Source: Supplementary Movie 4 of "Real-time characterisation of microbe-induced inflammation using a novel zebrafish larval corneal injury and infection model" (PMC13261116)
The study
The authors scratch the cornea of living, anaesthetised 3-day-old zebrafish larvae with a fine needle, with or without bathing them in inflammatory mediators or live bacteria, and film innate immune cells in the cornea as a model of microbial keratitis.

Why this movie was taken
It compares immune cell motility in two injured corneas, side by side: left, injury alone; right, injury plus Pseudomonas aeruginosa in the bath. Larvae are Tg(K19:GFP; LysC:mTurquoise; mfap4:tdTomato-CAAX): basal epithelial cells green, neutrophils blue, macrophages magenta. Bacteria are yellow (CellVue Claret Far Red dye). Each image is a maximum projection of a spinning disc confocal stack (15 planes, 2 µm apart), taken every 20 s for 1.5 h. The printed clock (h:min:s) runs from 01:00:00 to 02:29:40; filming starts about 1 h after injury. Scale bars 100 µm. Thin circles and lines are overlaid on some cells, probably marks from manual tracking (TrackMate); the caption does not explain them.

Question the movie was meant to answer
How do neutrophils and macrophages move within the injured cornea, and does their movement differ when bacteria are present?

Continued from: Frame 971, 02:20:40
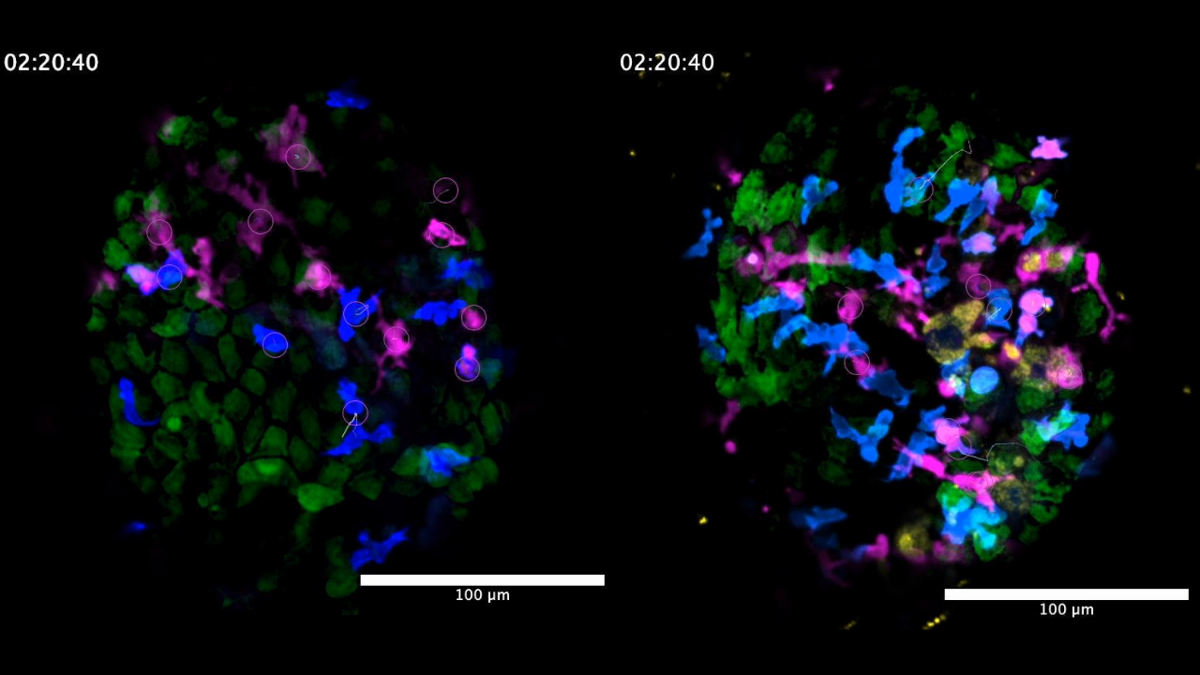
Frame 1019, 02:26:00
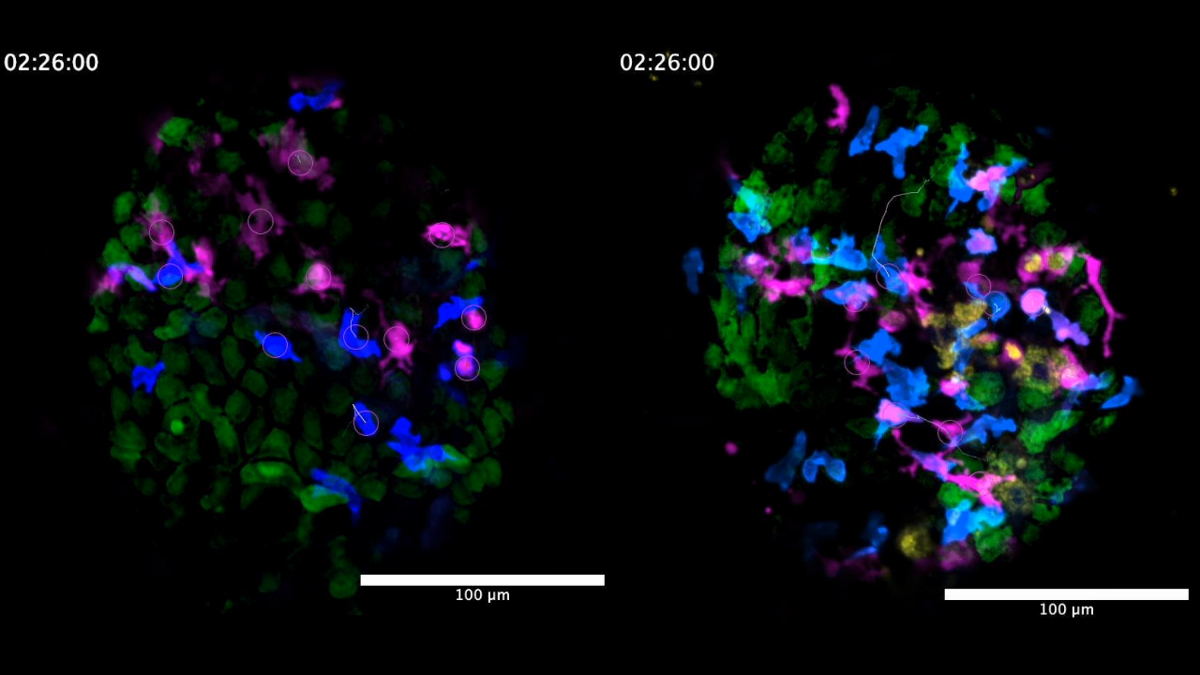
The rounded neutrophil beside the old dye deposit, fixed for about 30 minutes, stays at nearly constant brightness until 02:22:40 and then loses its signal by 02:23:20 without visibly crawling off, and rounded K19-positive cells now show at its site. A loss within 40 seconds suggests rupture with escape of cytoplasmic mTurquoise more than gradual fading, but detachment or movement out of the imaged depth cannot be excluded. In zebrafish tail wounds, rounded pioneer neutrophils can release their contents as a swarm forms (PMC8298094); no swarm follows here.

A neutrophil stretches up from below and crosses the dye-loaded cell from about 02:23, obscuring its dye-poor oval, so the absence of neutrophils there was temporary. The visible dye shrinks and looks broken up, which could be covering, probing or deformation rather than clearance. At the upper body's former site only a double-labelled cell remains distinct. Another neutrophil runs about 35–40 µm from the upper epithelium to cells bordering the gap, while others leave below. A double-labelled cell joins neutrophils near the upper margin.

With injury alone, a neutrophil enters the lower epithelium from the margin and another leaves its neighbour to join one about 20–25 µm away. Most macrophages only reshape, so neutrophils still account for most movement in this cornea.

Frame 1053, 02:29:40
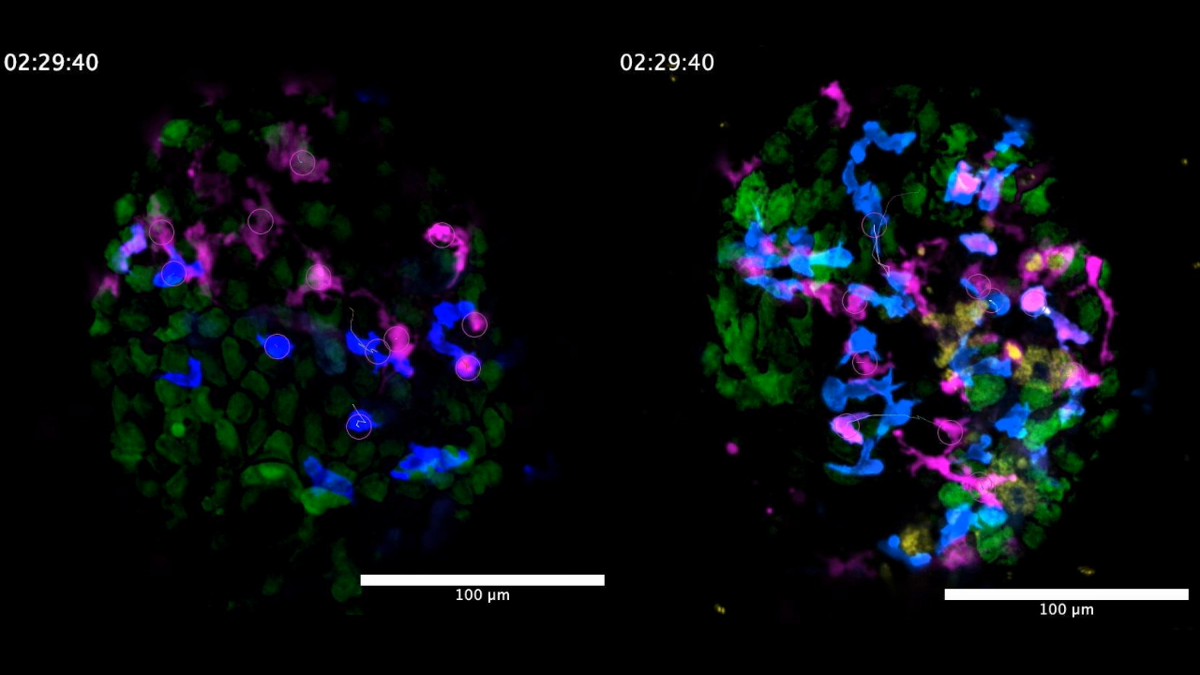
Neutrophils are still splitting between searching and meeting other leukocytes as filming ends. In the bacteria-exposed cornea, the one that had reached cells bordering the gap reverses and crawls about 20 µm back up, while a neutrophil from the upper epithelium advances toward it, leaving a head-to-tail chain. A double-labelled cell moves about 20 µm into the K19-poor gap and rounds up beside neutrophils spreading from the lower group; another neutrophil crosses the gap to join them. Near the lower margin, a neutrophil curls around a compact dye-bearing body, which suggests contact or attempted uptake. The two cells that filled with dye later persist, the second with its dye-poor oval well exposed, but the two earlier round bodies are gone and a double-labelled cell sits at each site. Macrophage vacuoles near the margin hold bright dye, so some dye-bearing material has probably been engulfed even as new material appears.

With injury alone, a neutrophil leaves above, and the central one shifts about 10 µm to a macrophage that barely moves.

Over the whole movie, the fastest runs look similar in both corneas. With bacteria there are more leukocytes, fewer neutrophils sit still and short-lived gatherings are more frequent, though one eye each cannot prove cause.

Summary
Injured corneal tissue and, where present, bacteria probably release cues that recruit leukocytes: neutrophils search by fast crawling, while macrophages mostly stay and probe with their arms. By 01:00:00 both corneas already held leukocytes, roughly twice as many neutrophils with bacteria. Neutrophil-labelled area then grew about 2.5-fold with bacteria by 01:45:00 and about 2-fold with injury alone by 02:04:20.

With injury alone, neutrophils crossed the epithelium, paused and were exchanged with surrounding tissue. A K19-bright epithelial cell rounded up by 01:13, shrank from 01:27 and was lost from view after a double-labelled cell reached it near 01:34. A three-neutrophil cluster formed around 01:55 and loosened by 02:00:20; another brief massing came near 02:15.

With bacteria, neutrophils repeatedly gathered and scattered around dye-bearing bodies and the K19-poor gap, for example at 01:38–01:45, 01:47:40, 02:09 and 02:16–02:19. Two large round bodies filled with bacterial dye from about 01:25. The lower one dwindled to a speck by 02:08 with a double-labelled cell attached, and the upper one was no longer distinct by about 02:22. The first dye deposit faded while neighbouring cells with dye-poor ovals filled, so dye-bearing material was turning over rather than simply persisting. Macrophage vacuoles near the margin gained dye from about 01:49 onward. One neutrophil rounded up on the deposit by about 01:51, stayed fixed for about 30 minutes and lost its signal within 40 seconds around 02:23.

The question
The movie answers this partly. Neutrophils alternate pauses, reversals and directed runs of about 9–13 µm/min. Most macrophages reshape in place or shift slowly, with occasional faster excursions. The fastest runs are similar in both corneas (01:32:20, 01:41:00, 02:12:20), but the neutrophil population shifts more with bacteria: its signal overlaps itself less after one minute throughout, and rough tracking gives a typical three-minute displacement of about 6 µm against 3 µm. Several neutrophils with injury alone barely move for long periods. Turnover slows over time in both corneas. With bacteria, neutrophils also gather more often and in larger groups; gathering without bacteria at 01:55 and 02:15 makes this a difference of degree. Crowding makes tracking less certain with bacteria. One eye per condition, possible wound-size differences, projected depth and uncertain double-labelled cells prevent a causal conclusion.

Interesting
1. Dye-loaded bodies appear, dwindle and are replaced (01:25–02:29:40), while macrophage vacuoles fill with dye. Dying cells being dismantled and partly engulfed is the likeliest reading; break-up or movement out of the imaged depth could also contribute, and the dye may be bacteria or transferred CellVue. Genetically fluorescent bacteria, a dye-only control, nuclear and death markers, and full z-stacks would separate these.

2. Neutrophils visit these bodies repeatedly without a lasting swarm, even around a neutrophil that rounds up and then vanishes. In zebrafish tail wounds, rounded pioneer neutrophils can seed swarms and release their contents (PMC8298094), and Cxcr1 and Cxcr2 balance clustering against dispersal (PMC6856356). Whether either applies here is a guess. A membrane-permeability dye, Cxcr1/2 or LTB4 blockade, neutrophil calcium imaging, and live against killed bacteria in matched wounds would test it.

3. Double-labelled cells crawl as fast as neutrophils (01:32:20, 01:51:00), yet one stayed on the lower body for over 30 minutes while it disappeared. They could be LysC-positive macrophages, since lysC reporters can mark a subset of macrophages (PMC1877083), neutrophils with mfap4 signal, or cells carrying engulfed material. Co-travel of both signals supports single cells in several cases, but identity is uncertain. Single-plane imaging, a second neutrophil reporter such as mpx, and sorting with RNA sequencing would resolve it.

